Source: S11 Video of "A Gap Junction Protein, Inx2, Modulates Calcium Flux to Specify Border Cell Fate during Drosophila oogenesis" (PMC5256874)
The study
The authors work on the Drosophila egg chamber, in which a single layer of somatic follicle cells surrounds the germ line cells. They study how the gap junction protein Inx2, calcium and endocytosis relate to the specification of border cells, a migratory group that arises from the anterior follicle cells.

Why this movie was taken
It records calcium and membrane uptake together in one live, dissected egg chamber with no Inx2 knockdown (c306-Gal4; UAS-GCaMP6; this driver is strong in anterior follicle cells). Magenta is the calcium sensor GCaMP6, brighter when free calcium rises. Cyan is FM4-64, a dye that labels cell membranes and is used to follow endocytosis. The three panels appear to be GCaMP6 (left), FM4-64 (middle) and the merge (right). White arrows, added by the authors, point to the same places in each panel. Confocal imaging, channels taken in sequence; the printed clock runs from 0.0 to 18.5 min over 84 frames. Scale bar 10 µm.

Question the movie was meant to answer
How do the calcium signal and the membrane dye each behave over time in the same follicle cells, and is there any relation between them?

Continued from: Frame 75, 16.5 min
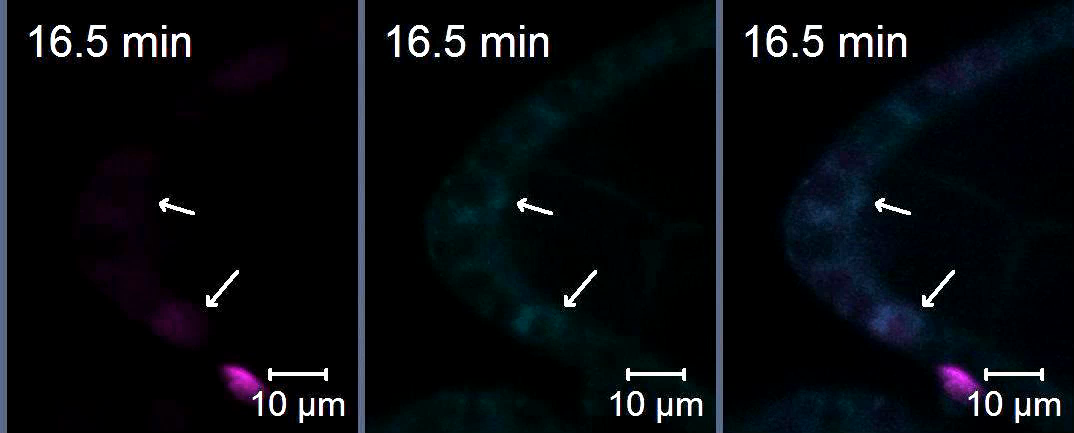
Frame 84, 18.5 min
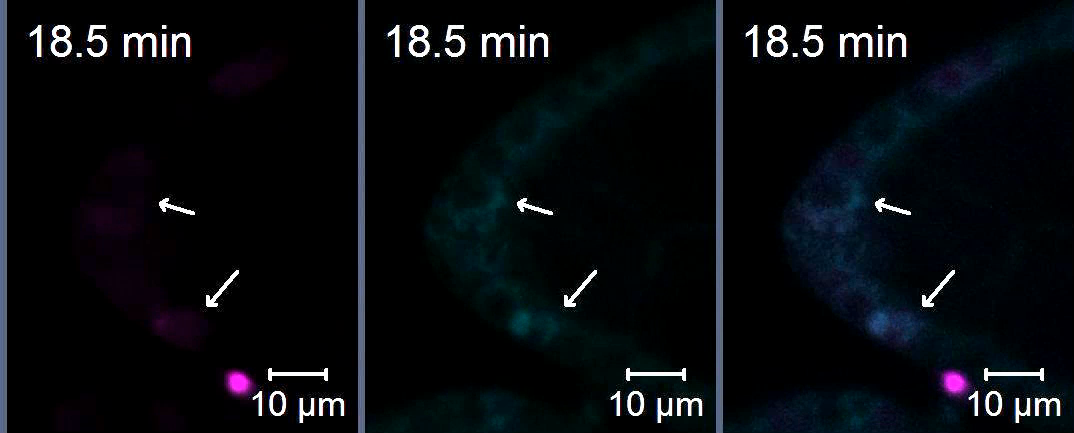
The outlying cell is not recovering but rounding up. Within about a minute it draws in from an elongated, uneven body about 6.5 µm long to a compact sphere about 4 µm across, which then holds its size, with GCaMP6 saturated again in its centre. Sustained calcium can drive actomyosin contraction, but shrinkage also concentrates the sensor: total signal does not rise as the body shrinks, so the brighter core need not mean new calcium. Partial recovery is now less likely than a stressed or dying cell, though a changed focal plane could exaggerate the shrinkage.

In the lower-arrow cell, GCaMP6 falls a little further and leaves a small focus, while the FM4-64 patch condenses into a punctum overlapping it. The same pairing appeared at 3.4 min, also as germ line membranes faded, so it is probably a persistent endocytic compartment passing through focus. Dye also outlines the upper-arrow cells more sharply without new firing, and the dark rounded area fills with dye, again as germ line membranes fade.

By the end, FM4-64 is concentrated near both arrows, where calcium was active earlier, but the dye there rises and falls with focal plane and no consistent timing links the two; a delayed or permissive role for calcium remains possible.

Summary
The anterior follicle cells form a one-cell-thick epithelium over the germ line, in which innexin gap junctions are known to couple neighbours. Here calcium rose in individual cells or small groups rather than in a tissue-wide wave. The upper-arrow cells fired by 0.2 min; a weakly labelled cell farther along rose with them, and a more distant one peaked at 0.7–0.9 min. A neighbour fired at 1.6 min, and one distant cell briefly at 4.7 min. The sharp peaks fell within seconds, but the cell beside the upper arrow then held a plateau above half its peak until about 3.4 min and was still raised at 5.4 min. Later rises in the epithelium were weak.

The lower-arrow cell showed a GCaMP6 focus from about 2.0 min, strongest near 3.0 min. Its body signal faded to 5.4 min and returned to about its starting level by 7.6 min, together with germ line membranes, so this was probably focus rather than a calcium rise. Its FM4-64 formed a partial ring by 1.3 min, a punctum at 5.4 min, a broken ring again, and another punctum by 18.5 min. An outlying cell surged in calcium at 14.1 min and had rounded up by 17.4 min, probably stressed or dying.

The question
The movie answers this partly. Calcium rises within seconds and falls over seconds to minutes, whereas FM4-64 rearranges over minutes. Spatially they are related, since dye concentrates near both arrows, and the signals overlap in a focus at 3.4–5.4 and 18.5 min. Timing is inconsistent: transients at 0.2 and 1.6 min bring no immediate uptake, dye precedes the lower-arrow focus, and it strengthens at 15.2–16.5 min while calcium there is low. Much of the dye change near both arrows mirrors focus, growing when germ line membranes fade, and a general one-frame step at about 11 min is not uptake. Calcium could permit or precede uptake, but these effects, bleaching and the lack of a perturbation prevent a causal conclusion.

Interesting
1. Neighbouring cells fired about 80 seconds apart (0.2 and 1.6 min), and a cell beyond the first brightened and dimmed in step with the second. This could reflect IP3 or calcium passing through gap junctions, a common trigger, or independent firing. Earlier work on this tissue describes periodic calcium waves spreading between follicle cells and depending on Inx2 (PMC8330916). Confidence is low here, from one sequence. Uncaging IP3 in one cell, with and without Inx2, would test it.

2. The cell beside the upper arrow kept a raised signal for minutes after its spike, whereas most transients in a companion movie of the same genotype halved within about 5–35 seconds. GCaMP6f signals can halve in about 9 seconds in cultured cells (PMC5138832), so sensor kinetics alone is an unlikely cause, although the GCaMP6 variant is not given here. Prolonged entry or release, or stress, are candidates. Confidence in the plateau is moderate because focus drifted. A ratiometric sensor, z-stacks and blocking store-operated entry would separate these.

3. A GCaMP6 focus overlaps an FM4-64 punctum in the lower-arrow cell at two separate times. It could be calcium beside an endocytic compartment, or trapped sensor or autofluorescence; simple bleed-through is unlikely, because from 3.4 to 5.4 min the sensor halved while the dye still grew. Confidence in the overlap is moderate, in its meaning low. Rab5, Rab7 and lysosome markers, a calcium-insensitive fluorophore, single-label controls and z-stacks would help.

